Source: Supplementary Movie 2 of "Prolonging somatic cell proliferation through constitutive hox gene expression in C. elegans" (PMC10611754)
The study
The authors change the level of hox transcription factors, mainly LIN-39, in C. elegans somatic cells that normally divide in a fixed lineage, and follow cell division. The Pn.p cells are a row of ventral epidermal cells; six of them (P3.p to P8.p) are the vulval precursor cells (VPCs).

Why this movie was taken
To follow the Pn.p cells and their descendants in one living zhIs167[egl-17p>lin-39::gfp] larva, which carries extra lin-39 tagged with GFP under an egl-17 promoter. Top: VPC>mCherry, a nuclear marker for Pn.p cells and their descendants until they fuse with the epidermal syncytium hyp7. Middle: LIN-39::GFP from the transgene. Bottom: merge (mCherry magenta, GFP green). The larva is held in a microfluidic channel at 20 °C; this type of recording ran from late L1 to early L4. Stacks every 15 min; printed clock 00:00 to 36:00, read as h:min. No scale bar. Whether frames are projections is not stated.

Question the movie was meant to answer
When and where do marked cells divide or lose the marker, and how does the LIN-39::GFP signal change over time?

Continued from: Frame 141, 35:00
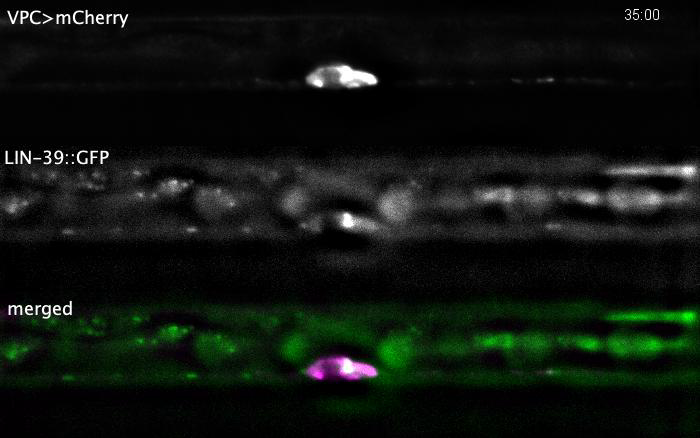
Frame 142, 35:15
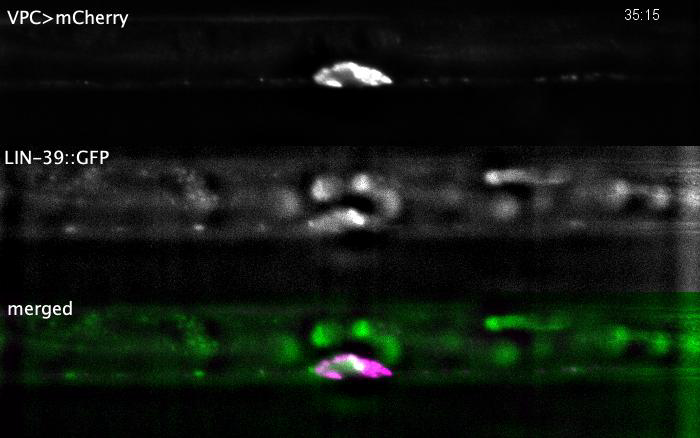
The vulval cells neither divide nor leave the group in these 15 minutes; the larva moves around them. Ventral GFP spots spread by a few percent and the VPC>mCherry fold lengthens by just under a tenth, so this time the vulva stretches roughly with the body. That weakens my earlier contrast between a stretching body and a fold of fixed length. Its roof looks more arched, which a slight roll or stretch could produce this quickly.

LIN-39::GFP persists as an oblique streak, brightest near the middle of the fold, probably because persisting nuclei have tilted or come into focus rather than because egl-17 switched on in new cells. Some of this signal overlaps the mCherry-poor centre, so that gap need not be an empty lumen, as I suggested.

Two bright bodies without mCherry now sit dorsal to the fold, probably shifted gut or gonad. The dorsal streak lies much nearer the vulva with its brighter end reversed, so it may not be the structure I followed before.

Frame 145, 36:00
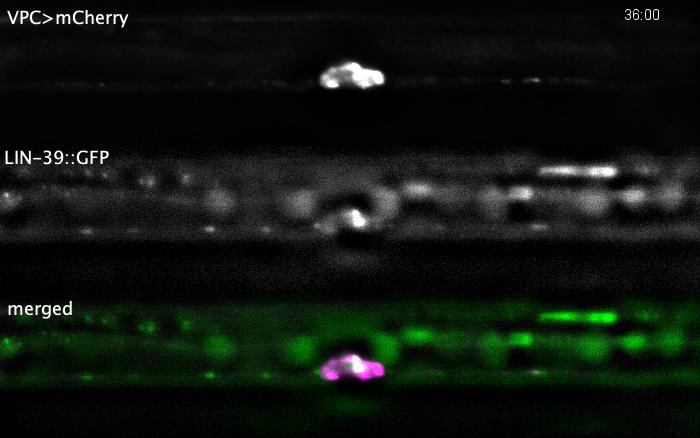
The vulval fold stays intact and stops dividing as far as I can resolve, while the larva's ventral side shortens around it. The VPC>mCherry group loses about a fifth of its length in two steps, and ventral spots on either side of it draw together in the same two steps, so posture explains this better than further invagination or cell loss. The dorsal GFP streak slides away from the vulva whenever these spots approach, as expected if the body bends ventrally. Its steady length suggests one structure, so I was probably wrong to doubt its identity because its bright end reversed.

LIN-39::GFP persists as one compact body near the middle of the fold, as bright as it was several hours earlier, so the protein has not been cleared. The two bright dorsal bodies disperse within 15 minutes, supporting gut or gonad.

By the end, extra LIN-39 has produced no resolvable divisions after folding, and the vulva came from three adjacent cells as in wild type. What departs from wild type lies earlier: eight marked cells, two of them more than the six VPCs, arranged with two close pairs that may come from early divisions.

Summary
LIN-39 normally keeps the VPCs out of hyp7 and supports their divisions; EGF, Notch and Wnt signals decide how often each divides. Here VPC>mCherry becomes detectable from about 03:00 to 03:45. Nine Pn.p cells are marked up to 06:00; one end cell loses the marker by 06:30, probably by fusing, and eight remain, including two close pairs. They stay undivided for about 14 hours. LIN-39::GFP builds up most in the fifth, probably P6.p or a P6.p daughter. It also rises and then falls in the two cells flanking it, as egl-17 does in wild type under Notch signaling. Between 21:15 and 22:00 all eight divide. By 22:15 the daughters of the outer five have nearly lost the marker, probably by fusing with hyp7. The central three continue: the fifth cell's daughters divide by 23:00 and its neighbours' by 23:30. A third round is partly visible from 24:30 to 26:00. From about 24:00 the group folds, most rapidly after 26:00, and is compact by 29:00. LIN-39::GFP stays concentrated in the fifth cell's descendants, weakens during folding and is still present at 36:00. Many smaller changes in spacing and length were movement of the larva.

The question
The movie answers this partly. One marker loss occurs between 06:00 and 06:30. First divisions run from 21:15 to 22:00, and only daughters of cells four to six stay marked at 22:15. The second round is clear at 23:00 to 23:30; the third shows as added nuclei, but the final count is not resolvable. LIN-39::GFP rises from 06:30, is strongest in the fifth cell by 11:00 and is clear in most of the eight by about 13:15. From 16:30 to 20:30 it falls by more than a third in the fourth cell and by more than half in the sixth, but rises or holds in several others. It is intense in the fifth cell's descendants from 23:00. Its bright area falls by about half by 28:15, partly through overlap, then shows no lasting further fall to 36:00; a dip at 31:00 to 32:00 reverses. The fifth cell is too bright on this display to measure. Marker loss does not itself prove fusion, and no matched control larva was followed here, so no event can be attributed to extra LIN-39 from this movie alone.

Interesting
First, eight marked cells are two more than the six VPCs. The authors' legend describes early Pn.p duplications in this larva. The fourth and fifth, and sixth and seventh, are close from the start and spread apart faster than the row, so they are probably sisters born before the marker was readable. The vulva would then come from two P6.p daughters and one P7.p daughter. The alternative is P2.p to P9.p with two cells that escaped fusion. I favour duplication, moderately. A marker that is on from L1, with a junction marker such as AJM-1 and non-transgenic siblings, would decide.

Second, LIN-39::GFP falls in both cells flanking the fifth before they divide, and all three become vulval. In wild type an egl-17 reporter pulses transiently in presumptive 2° cells (PMC6316802). Lateral signaling therefore probably still works with extra LIN-39. A Notch activity sensor in the same larvae would test it.

Third, outer cells divide before the fifth, but in the study's companion LIN-39::GFP recording P4.p, P5.p and P7.p also divide 15 to 30 minutes before P6.p, so high LIN-39 need not delay the division. The fifth cell then divides again after about 1.5 hours, against about 2 hours for P6.p there. One larva each cannot show an effect; a CDK activity sensor and graded LIN-39 levels could.

Fourth, LIN-39::GFP persists in the fold to 36:00 without resolvable extra division. These cells may have stopped responding to LIN-39, or the level may be too low; I am unsure. Re-inducing LIN-39 after folding, with a cell-cycle reporter, would test it.

